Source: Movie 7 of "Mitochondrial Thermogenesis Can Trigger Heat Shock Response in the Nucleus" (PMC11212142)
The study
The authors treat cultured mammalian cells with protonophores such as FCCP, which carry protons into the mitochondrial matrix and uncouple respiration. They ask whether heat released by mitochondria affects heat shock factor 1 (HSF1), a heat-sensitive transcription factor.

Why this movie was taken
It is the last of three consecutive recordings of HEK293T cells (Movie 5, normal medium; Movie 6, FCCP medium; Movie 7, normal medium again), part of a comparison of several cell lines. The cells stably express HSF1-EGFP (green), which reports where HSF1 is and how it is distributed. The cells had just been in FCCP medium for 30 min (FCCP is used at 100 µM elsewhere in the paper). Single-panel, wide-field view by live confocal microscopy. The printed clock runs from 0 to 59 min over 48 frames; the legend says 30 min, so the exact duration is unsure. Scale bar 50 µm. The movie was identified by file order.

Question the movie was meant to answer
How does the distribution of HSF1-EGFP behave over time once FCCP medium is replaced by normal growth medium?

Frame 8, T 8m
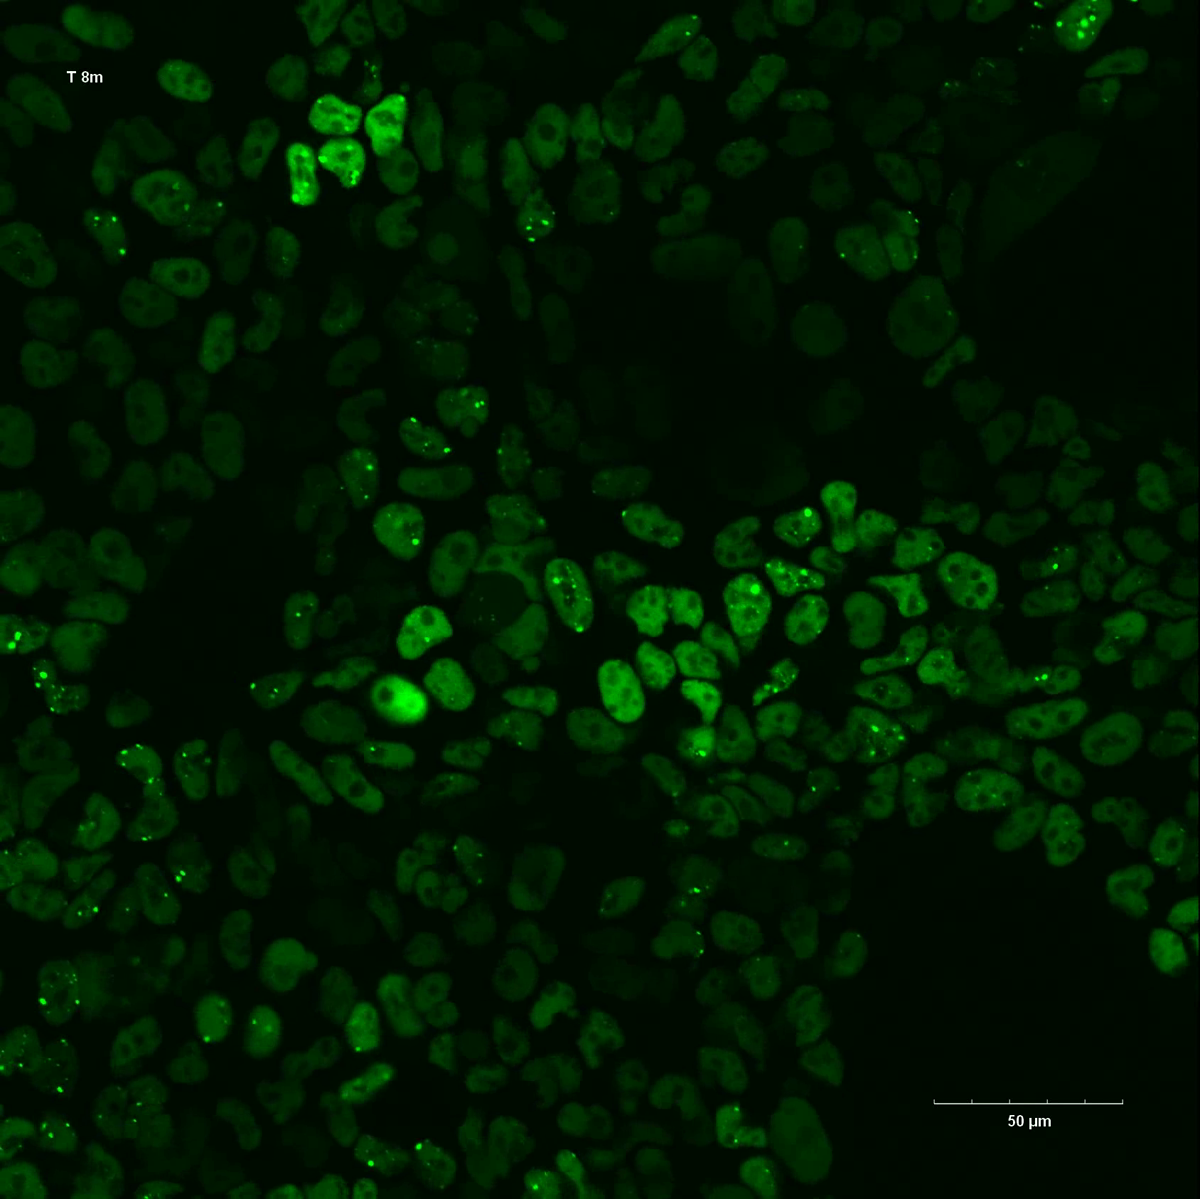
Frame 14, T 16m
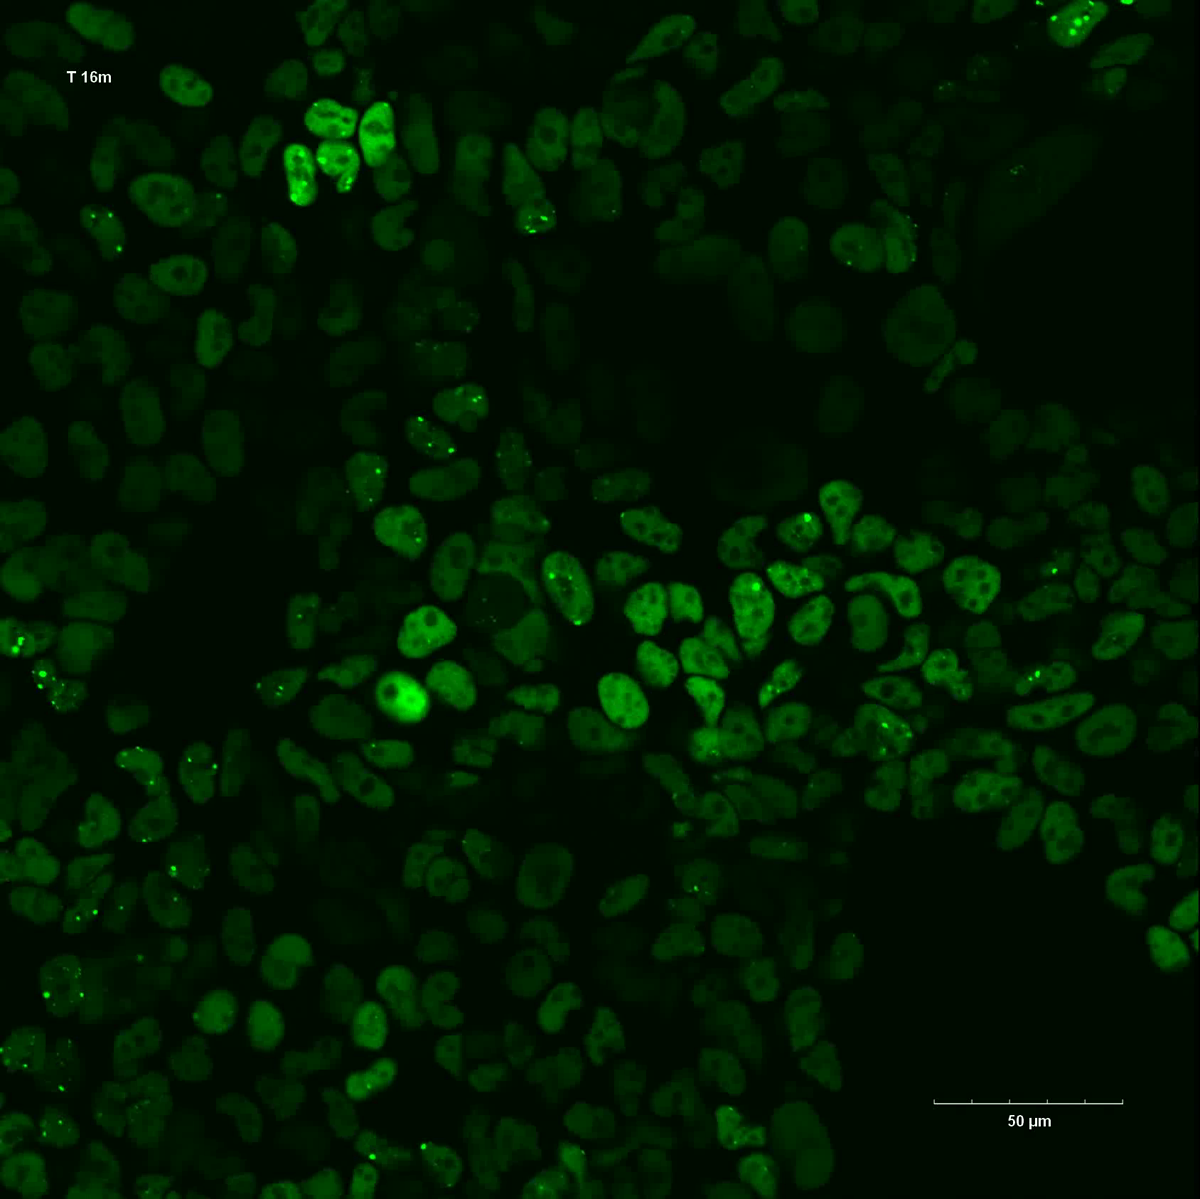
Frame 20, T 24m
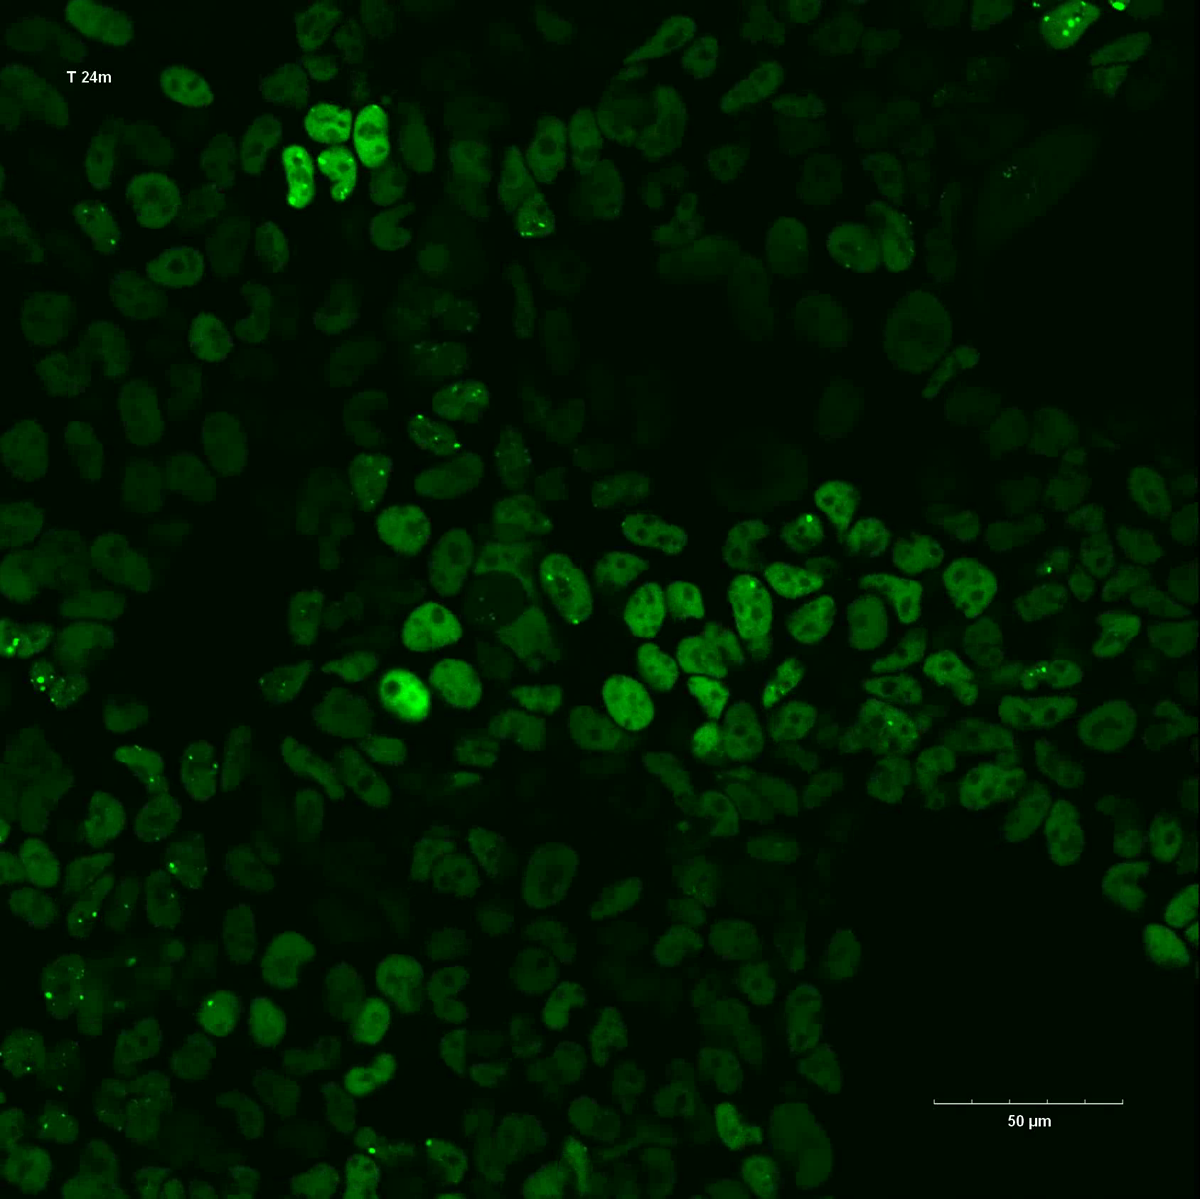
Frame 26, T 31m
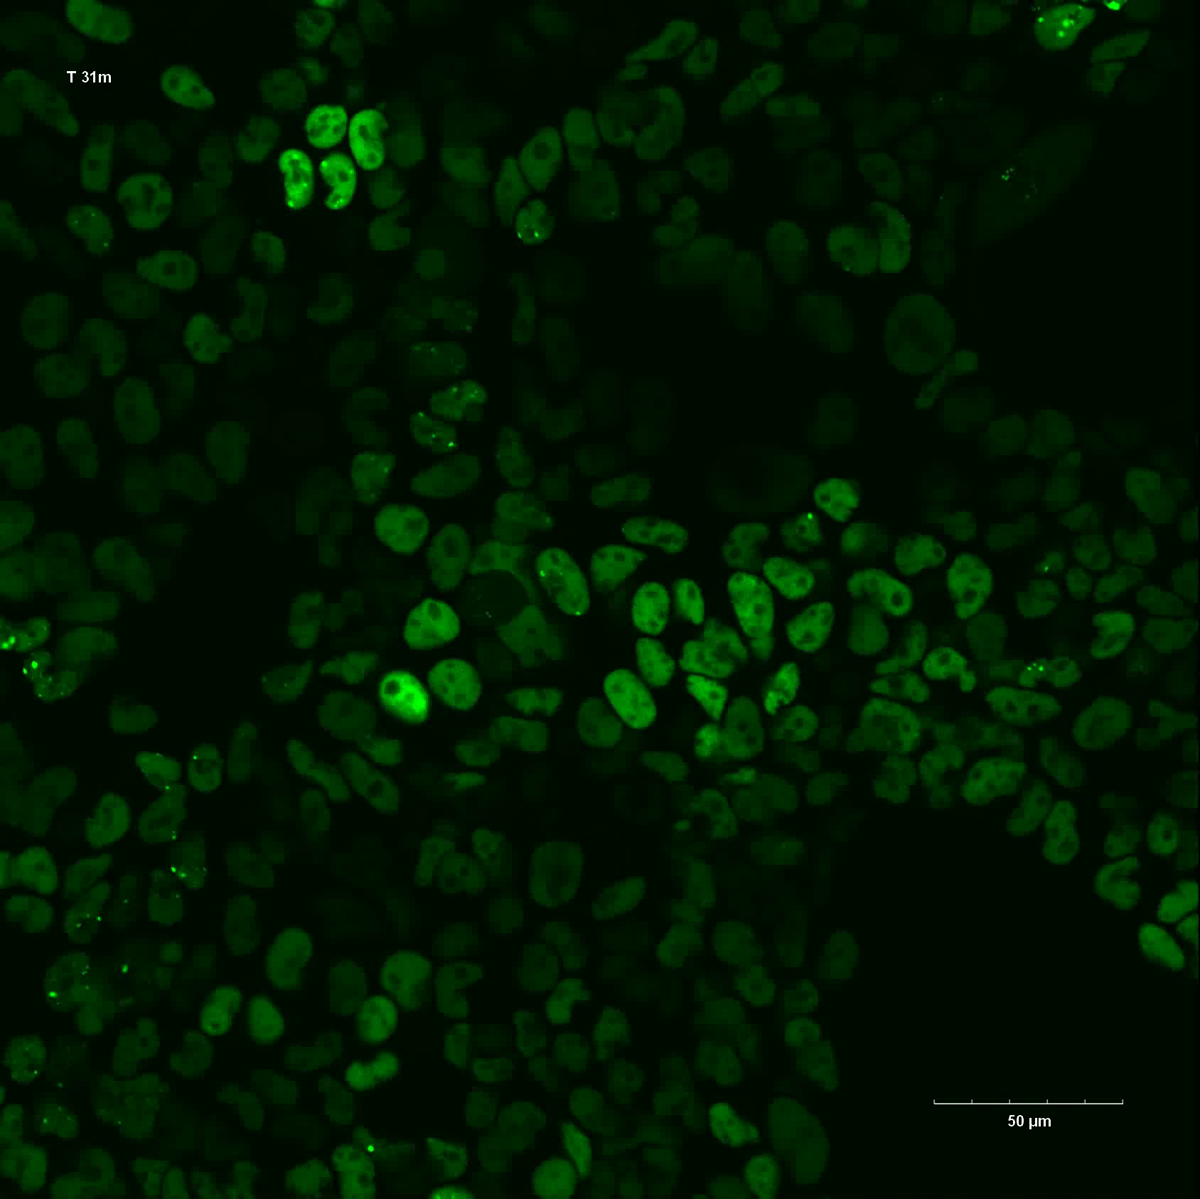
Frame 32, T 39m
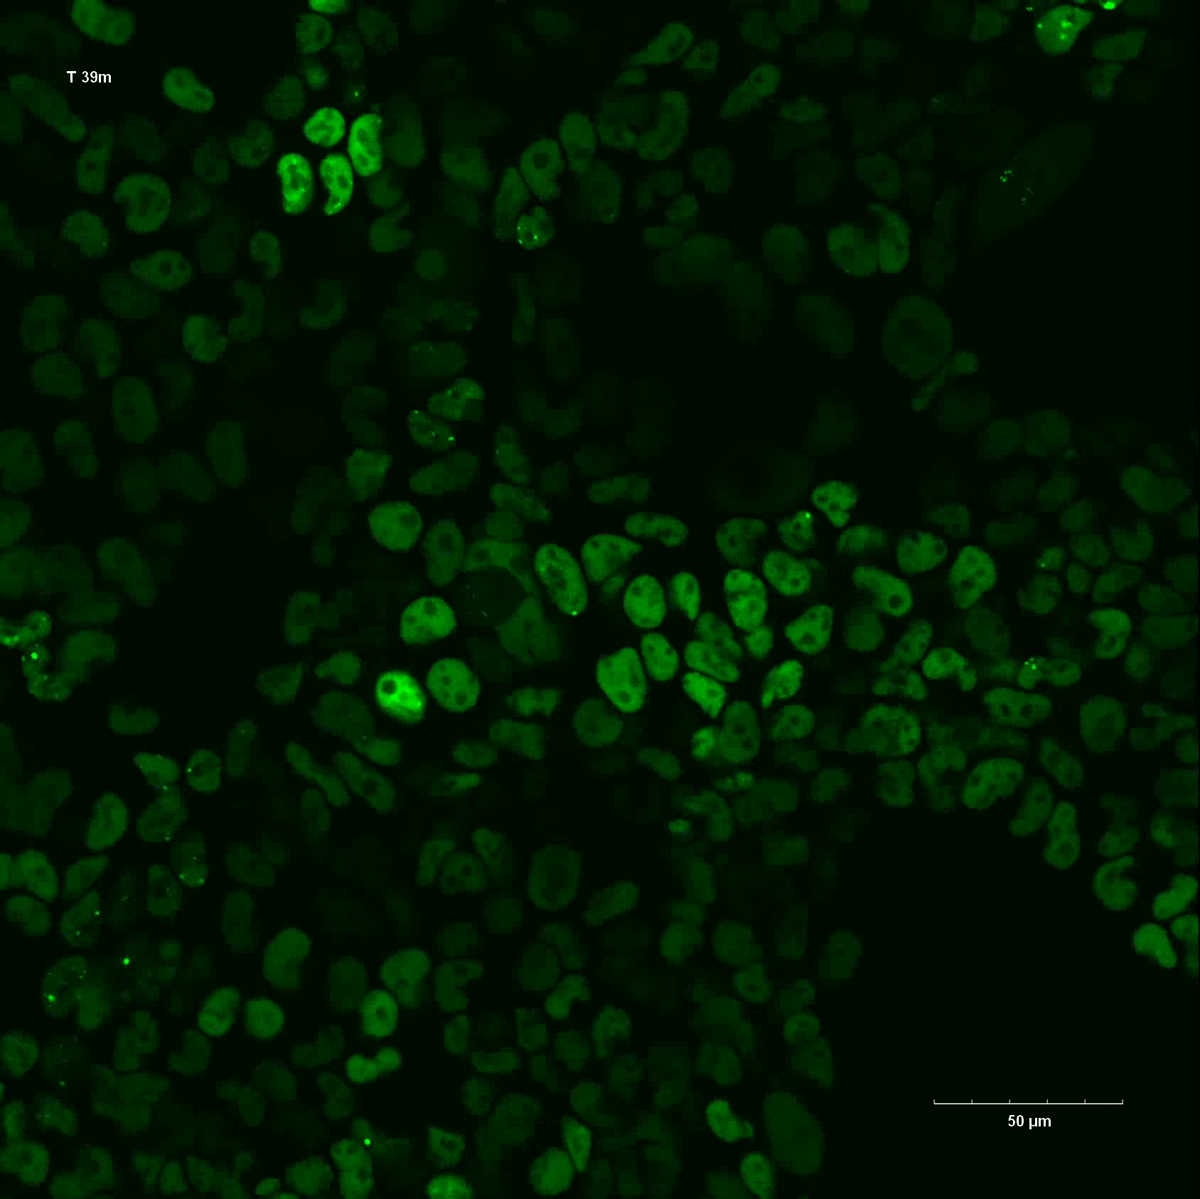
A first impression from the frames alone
One cell builds up an HSF1 cluster while the rest of the field releases HSF1. Seen: a small cluster of spots strengthens from about 8 to 46 min in normal medium and remains at 59 min, when about nine tenths of distinct foci elsewhere are gone. This cell is unusually large and dim, and its cytoplasm is about as bright as its nucleus. Inference: recovery may itself be a stress for this cell (reperfusion-like oxidative stress, failed repolarization), or HSF1 may be entering a detergent-resistant aggregate rather than a stress body. Slow movement of a flat cell into the optical section is the main alternative.

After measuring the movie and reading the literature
One cell keeps gathering HSF1 after drug washout
After a mitochondrial drug was washed out, about nine tenths of the bright HSF1 spots in the field were lost within an hour, but in one large, dim cell the spots, which had first appeared late in the drug treatment, became about five times brighter in total.

First, the limits. This is one cell in one movie, and the tests that would fix the cause (z-stack, DNA dye, viability dye, FRAP) cannot be run on it. Of two other washout movies opened, none repeats it.

HSF1 gathers into bright spots when cells are stressed and lets go when stress ends. In Movie 7, FCCP has just been replaced by normal medium and the field does let go: spot peaks fall from 542 to 60, or 324 to 22 at a strict threshold.

One large, dim cell at upper right does the opposite. Its summed spot excess is about 1,600 at the start, 8,700 near 50 min and 7,500 at the end; a second group of spots goes from 83 to 5,100. It ranks first of ten gain sites in the field and is the only one that starts nearly empty. The video appears to refresh every 12 frames; on those frames alone the values are 1630, 2340, 4610 and 7642, so the rise is real, but the early dip and late decline are not secure.

The earlier movies change the meaning. The cell has no foci before FCCP or in the first half of the FCCP movie. Its first spot appears at about 15-16 min of FCCP, when the field already had most of its spots. The cluster is therefore not born in recovery: it started under the drug and carried on. Meanwhile the cell's total light fell only 4% and its diffuse level stayed flat, which fits HSF1 already in the cell being drawn together.

I favour a late, slow responder, at about 45%. That is inference. Several measurements go the other way: the outline shrinks, the nuclear shadow fades and the first group dims as the second rises, as a cell shifting through the focal plane would show. Neighbours lose their foci by frame 16, which argues against trapped drug. A second large dim cell does not gain, so no class of cells is claimed. An aggregate, or vesicles beside the nucleus, cannot be excluded.

In U2OS, cells release foci at uneven times but all those viewed cleared. In Movie 11 one HEK293T cell builds very bright foci, but FCCP is still present.

The paper reports rapid disappearance only, and its still of this field seems cropped to leave the cell out. Foci that fail to resolve under prolonged stress are known; the key earlier study could not be opened. What is left is one outlier cell: real, modest and unexplained.

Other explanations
(1) Movement of a flat cell through the optical section (about 25%). For: cell outline shrinks (a check about 6800 to 5400 px; a check 7342 to 6712 px) and its thin tail is lost; nuclear shadow fades; the first group dims as the second brightens. A constant diffuse level does not exclude it. Against: the nucleus was in view without foci in Movie 6 frames 8-12; half-maximum area of the main spot scatters without steady narrowing (compression makes this a weak test); several new spots appear at separate positions. (2) Persistent aggregate, gel-like HSF1 or a dying cell (about 15%). For: growth without the drug, cytoplasm at least as bright as nucleus. Against: no blebbing or loss of light by 59 min. (3) Perinuclear vesicles or autofluorescence (about 10%). For: spots sit at the margins of the nuclear shadow and the cell is dim and not nuclear. Against: absent before FCCP and resemble neighbours' foci. (4) New stress on washout (about 5%). Against: onset was already in FCCP; rate does not clearly change at washout, but the early dip is not secure, so a later added stress is not excluded. (5) Compression: explains the steps, not the trend at the four refresh frames.

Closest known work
Nearest opened: PMC11863153 (passages read): says HSF1 stress bodies resolve on recovery and become gel-like under prolonged stress, linked to apoptosis (citing Gaglia 2020). Same: foci that fail to resolve. Different: here the drug had been removed and foci brightened. PMC3704536 (passages read): HSF1-eGFP in stress bodies exchanges (half-time 65 s, full recovery about 600 s); no growth after stress. PMC11212142 (source, passages read): same cells, loss of foci only. PMC7135912 (Gaglia 2020): tried, not in open collection; may well cover single-cell variation, so novelty is untested there. PMC8124827, PMC7889540: search openings only. Left as new: one cell's growth of foci after washout.

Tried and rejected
Automatic cell segmentation failed in many frames and was replaced by a tracked ROI; one script returned nothing; one stopped on late frames and was redone. Masks in a check merged with neighbours in some frames. Nucleus/cytoplasm patches drift off the cell late and are used only for first frames. Bleaching, saturation and display gain rejected: background 10-11 through Movie 7, diffuse level flat. U2OS 'gain' sites: two viewed late sites were a bright nucleus or debris; a third was a cell that kept its foci and then cleared; the smaller sites were not viewed. Movie 11: one HEK293T cell built large foci (excess 33 to about 18,500, saturating) in continuing FCCP, but the field peak count did not fall clearly (146 to 145), so my earlier wording that its neighbours lost foci is withdrawn; it is not a repeat.

